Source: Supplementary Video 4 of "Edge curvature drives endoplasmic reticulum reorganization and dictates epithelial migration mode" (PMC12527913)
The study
The authors grow sheets of MDCK epithelial cells (dog kidney line) around removable PDMS stencils on glass. Lifting off the stencil leaves a gap of defined shape with convex, concave and flat edges, into which the cells migrate. They study how cells and their internal structures respond to the curvature of the gap edge.

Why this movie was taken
It is part of the basic description of the gap model, showing live cells at a convex edge; a companion movie shows a concave edge. The cells express LifeAct, which marks the actin cytoskeleton (green). No drug treatment is mentioned. Single panel; the black area is outside the labelled cells. There are 7 frames; the printed clock runs from 00 to 30 min, so about 5 min apart if evenly spaced. That time zero is just after stencil removal is likely but not stated for this movie. Scale bar 10 µm.

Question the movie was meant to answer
What happens to actin and to the outline of the cells at a convex edge over the first half hour of filming?

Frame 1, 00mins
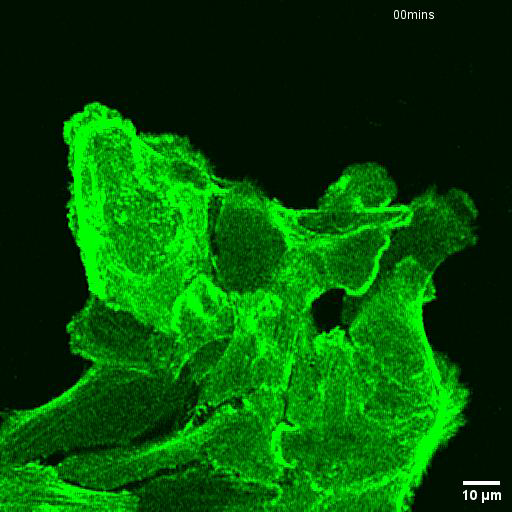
These MDCK cells form the margin of an epithelial sheet, bulging into space they can invade. LifeAct binds filamentous actin, so it reports two machineries that compete to shape such an edge. Branched actin, usually built by Arp2/3 downstream of Rac, pushes thin lamellipodia forward, while actomyosin bundles pull along the edge, and cadherin junctions pass that tension between neighbours. In earlier MDCK gap experiments, outward-bulging edges favoured persistent lamellipodia with broken cables behind them, and inward-curving edges favoured continuous contractile cables (PMC4510701). The movie asks how actin and the cell outline change at a convex edge over half an hour.

The edge already carries both machineries. The foremost cell has thick bundles along its flank and arching beneath its tip, with a ruffled rim of actin beyond them, and neighbouring cells extend a rounded lobe and broad, faint lamellae. Two bundles cross the base of that lobe, one straight and one bowed inward. On the opposite flank a heavy bundle follows the margin, yet a fine, spiky fringe projects past it, so bundling and protrusion coexist there. Between protruding cells the margin is drawn into smooth inward arcs, probably under tension. Cohesion looks incomplete, with an opening and narrow clefts between cells behind the front. Brightness differs greatly from cell to cell, which may reflect LifeAct expression as much as actin content, and the brightest bundles saturate, so their thickness is uncertain. One frame cannot show which protrusions are advancing.

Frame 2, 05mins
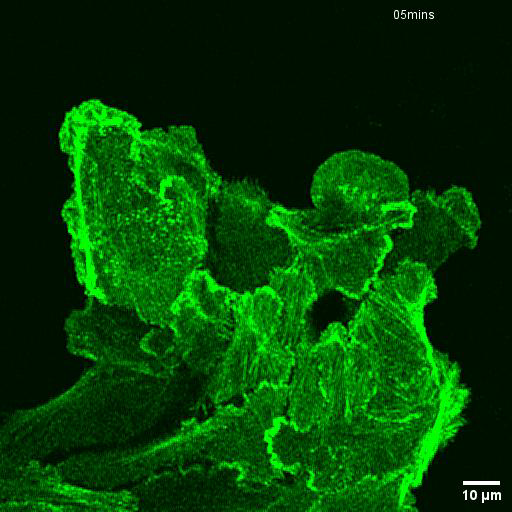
The convex margin is pushing outward mainly by crawling, and unevenly from cell to cell. The rounded lobe has spread into a broad fan, its front advancing about 4 µm in five minutes and its sides up to about 6 µm, a pace that fits a lamellipodium built by branched actin. The straight bundle that crossed its base has gone except for stubs at its two ends, while the bowed bundle behind it remains, so this cell may have given up one cable as it spread; the frames cannot tell whether that bundle disassembled, broke or slid back. The lamella beside the foremost cell also extends by a few micrometres, while that cell's tip gains little ground and instead broadens its ruffled rim.

Along this cell's outer flank, lobed protrusions now stand clear of the bundle, which persists as a continuous cable, so bundled actin does not prevent protrusion there. Cable and tip arc look thinner, but LifeAct was saturated in the first frame and is now dimmer across the sheet, so this need not mean disassembly. The opposite flank keeps its heavy bundle and spiky fringe with little net advance, and the opening behind the front has not closed.

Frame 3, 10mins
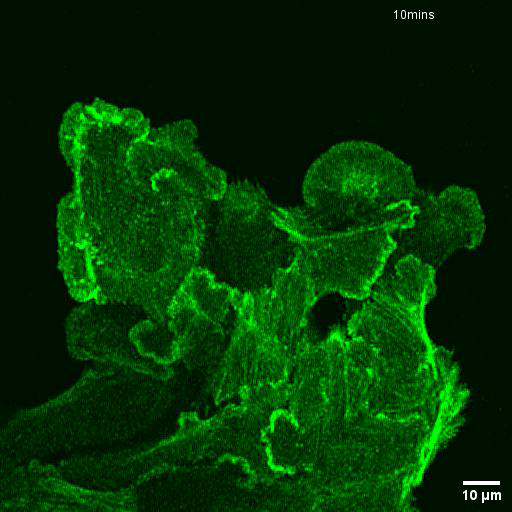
The foremost cell adds crawling along its outer flank while keeping most of its cable. The separate lobes on the lower flank have merged into one continuous lamellipodium that has moved out by up to about 4 µm, and another curls around the tip; between them a short stretch of bare cable still forms the edge. LifeAct dims across the sheet, but relative to the cell body the upper cable is as bright as before, so it has not been dismantled. Only midway down the flank, behind the new lamellipodium, is the cable frayed and interrupted, leaving a short bright segment near the cell's base, so any disassembly is probably local. Rac-driven branching may be drawing on the same actin pool there, or falling tension may be freeing the membrane to advance; the frames cannot separate these.

Elsewhere, the fan gains another 2–3 µm and widens, with the bowed bundle at its base persisting. The foremost cell's tip still barely advances, but a rounded lobe swells from the shoulder beside it. Behind the front, an actin-rimmed loop enlarges, probably a ruffle or lamella extending over or under a neighbour. The opening remains.

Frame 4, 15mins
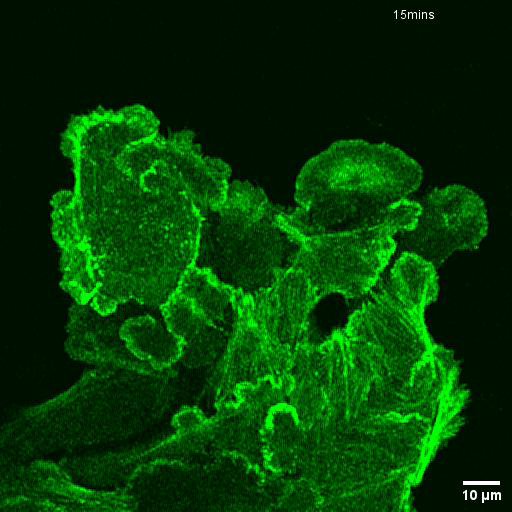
Protrusion and bundling now trade places along the foremost cell's edge. Near the tip, the lamellipodium on the outer flank has drawn back by 2–3 µm, uncovering the bright, continuous cable behind it, while the tip's other corner advances about 3 µm. The middle of the shoulder lobe turns from smooth to spiky and loses 2–4 µm, perhaps leaving filopodia or retraction fibres as branched actin collapses, while its outer part gains 2–3 µm. Lower on the flank, the lamellipodium becomes ragged but still gains up to about 3 µm at its upper end, and the cable segment behind it frays into short pieces. A thin bright rim also appears along the cell's side facing its neighbour.

LifeAct has brightened again across the sheet, so bleaching alone cannot explain the earlier dimming, and a focus shift is more likely.

The fan now spreads sideways by about 2 µm on each side with almost no forward gain, and the bundle at its base holds its place and curve. Behind the front, the opening remains, now more clearly rounded, beside sharper stress fibres.

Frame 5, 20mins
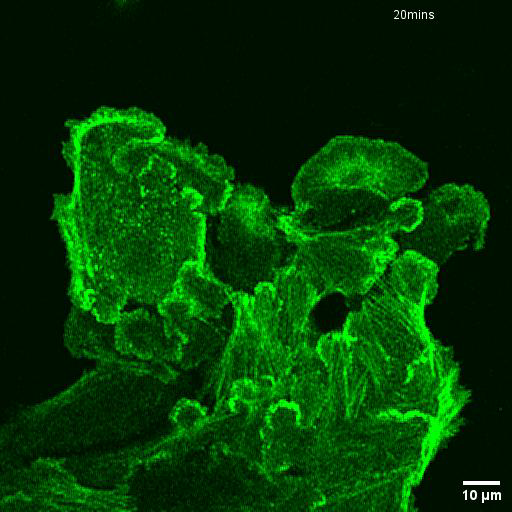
The foremost cell is returning its lower outer flank to a bundled edge, so the crawling phase there was temporary. The ragged lamellipodia have collapsed into actin bundles parallel to the margin, and the edge near the cell's base has drawn in by roughly 2–3 µm, leaving pointed corners farther up. The new bundles lie about 3–5 µm outside the line of the old cable, so the cell builds them within the ground its lamellipodium had gained and keeps part of that advance. Probably branched actin lost its drive while myosin gathered the remaining filaments, though LifeAct shows neither; in fibroblast-like cells, contractile arcs form by joining short bundles made in the lamellipodium (PMC3718327).

This cell's tip now has a smoother, continuous arc beneath a thin ruffled rim, with only about 1–2 µm gained at one corner, and the middle of the shoulder lobe draws in by another 2–4 µm. Its side facing the neighbour brightens, straightens and moves 1–2 µm toward that cell, which could be a rim pushing over the neighbour as readily as a tensed junction. A lobe at its base extends rearward toward or over a neighbour, so protrusion is not confined to the free edge.

The fan adds only about 1 µm, and less on one side, so its early fast spreading has slowed. The opposite flank stays bundled and the opening persists.

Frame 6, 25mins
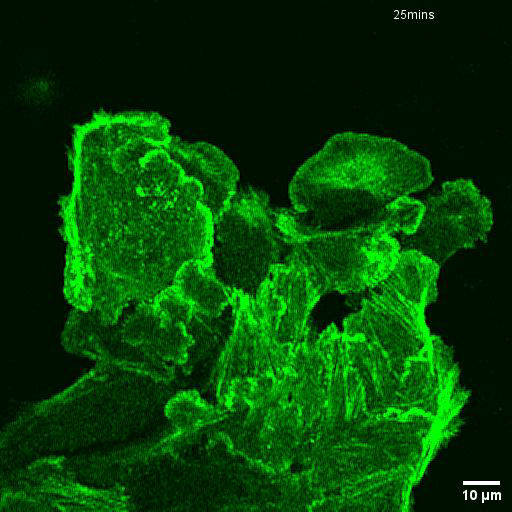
The foremost cell now works its inner side harder than its free front. Its tip and upper outer flank draw in by about 1–2 µm, and 3 µm at the outer corner, the ruffled rim shrinking onto a continuous arc and cable, consistent with bundling still winning there. Near the base, however, the edge moves back out by 1–2 µm into a broad, dense LifeAct meshwork, so even the flank's retraction is local.

Against its neighbour, this cell's side bulges outward by another 2 µm and joins a scalloped, bright rim. That looks more like a ruffle pushing toward or over the neighbour than a taut junction. The shoulder lobe turns smooth again and gains 1–3 µm, suggesting renewed branched-actin growth after its spiky phase.

Farther behind the margin, a lamella beside the opening advances several micrometres, probably over or under the adjacent cell, and another cell pokes into the opening, which stays unclosed. The fan gains barely 1 µm; the opposite flank is unchanged.

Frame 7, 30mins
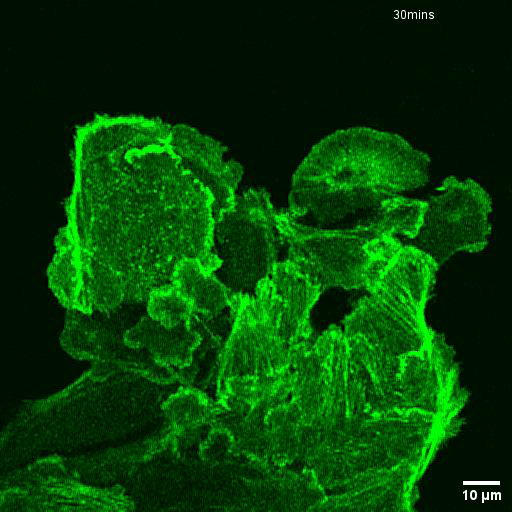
The foremost cell resumes crawling beside its base while keeping a cable there, so the two machineries are now layered. The dense meshwork has resolved into a narrow, straight bundle, in the same line as the bundles that formed at 20 min, and a rounded lamellipodium with an actin-rich rim has advanced by about 3–5 µm to stand 7–9 µm beyond it. Probably renewed branched growth pushes past a bundle that still bears tension.

The tip instead draws in its ruffled corner, leaving a smooth arc continuous with the flank cable. The shoulder lobe gains about 3–4 µm next to it but frays farther out. Against the neighbour, the scalloped rim smooths out: a bright band about 12 µm long lies beneath the tip, a chain of puncta follows, and the rim along the side thins but stops advancing. This fits a ruffle that is settling or collapsing better than a stable junction. Rounded lamellae still spread near this cell's base, and beside the opening two actin-rich lobes of neighbouring cells now meet across the cleft that separated them.

The fan rounds up, gaining 1–2 µm; the opening persists and the opposite flank stays bundled. Across the half hour, this convex edge lengthens its outline by roughly a tenth through local, often reversible protrusion, with bundles often persisting behind it.

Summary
At this convex margin of an MDCK sheet, protrusion and bundled actin act side by side, and their balance differs between cells. LifeAct shows both; that branched actin pushes and myosin pulls is inferred.

From 0 to 10 min, a rounded lobe spreads into a fan, gaining about 6 µm forward, then mainly widens and slows; by 30 min it stands about 10 µm farther out. A straight bundle across its base is lost by 5 min, while a bowed one behind it stays. A neighbour beyond the fan creeps out by about 4 µm. The foremost cell extends lobes along its outer flank from 5 min, which merge on the lower flank at 10 min. Its upper cable persists throughout and becomes more exposed from 15 min. Its lower cable frays at 10–15 min, and the protrusions there collapse at 20 min into new bundles 3–5 µm farther out. By 30 min, a new lamellipodium reaches 7–9 µm beyond this rebuilt cable. This cell's tip ends about 3 µm behind its starting position, under a smooth actin arc, while its shoulder lobe advances, retracts and advances again. The opposite flank keeps its heavy bundle and spiky fringe. Behind the front, actin-rimmed ruffles or lamellae rearrange, and an opening never closes.

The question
At this convex edge, the cell outline becomes longer and more lobed as lamellipodia advance locally, but the margin does not move out uniformly; the labelled area grows by about 8%. Actin appears in protrusion rims while bundles persist, fray or re-form behind them; no single cable comes to span the edge. This agrees with broken cables behind lamellipodia at outward-bulging MDCK edges (PMC4510701), although lamellipodia there were called persistent and several here collapse. The 0 and 10 min frames show the main spreading, 15 and 20 min the return of bundled edges, and 25 and 30 min renewed protrusion beside a cable.

The movie answers partly. The outline changes are clear, but saturation at 0 min and brightness and focus shifts up to 15 min prevent firm claims about actin amount. In the companion concave movie, much of the edge stays a smooth actin-lined arc without a broad fan, but one field of each cannot show that curvature causes the difference; that needs repeats.

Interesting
First, the foremost cell's lower flank alternates between protrusion and bundling within minutes, rebuilds its cable farther out, then layers the two at 30 min. Collapsing lamellipodia may feed actin into the new cable, ratcheting the edge forward. I am confident of the alternation and the shift, less so of the transfer. Photoactivated actin, imaged with myosin light chain, could track it, with Arp2/3 or ROCK inhibition testing dependence.

Second, actin-rimmed loops appear between cells behind the margin: one near the foremost cell's base grows by 15 min and is a scalloped lamella by 30 min, while another, deeper, has gone by 25 min. They could be lamellae crossing neighbours or dorsal ruffles. I am moderately sure they are protrusive. Mosaic two-colour labelling with z-stacks would separate these.

Third, the opening persists while stress fibres beside it look sharper from 15 min. Tension may hold it open, but focus could exaggerate the fibres, so this is a guess. Laser cutting of the fibres, traction imaging and a membrane label would test it.

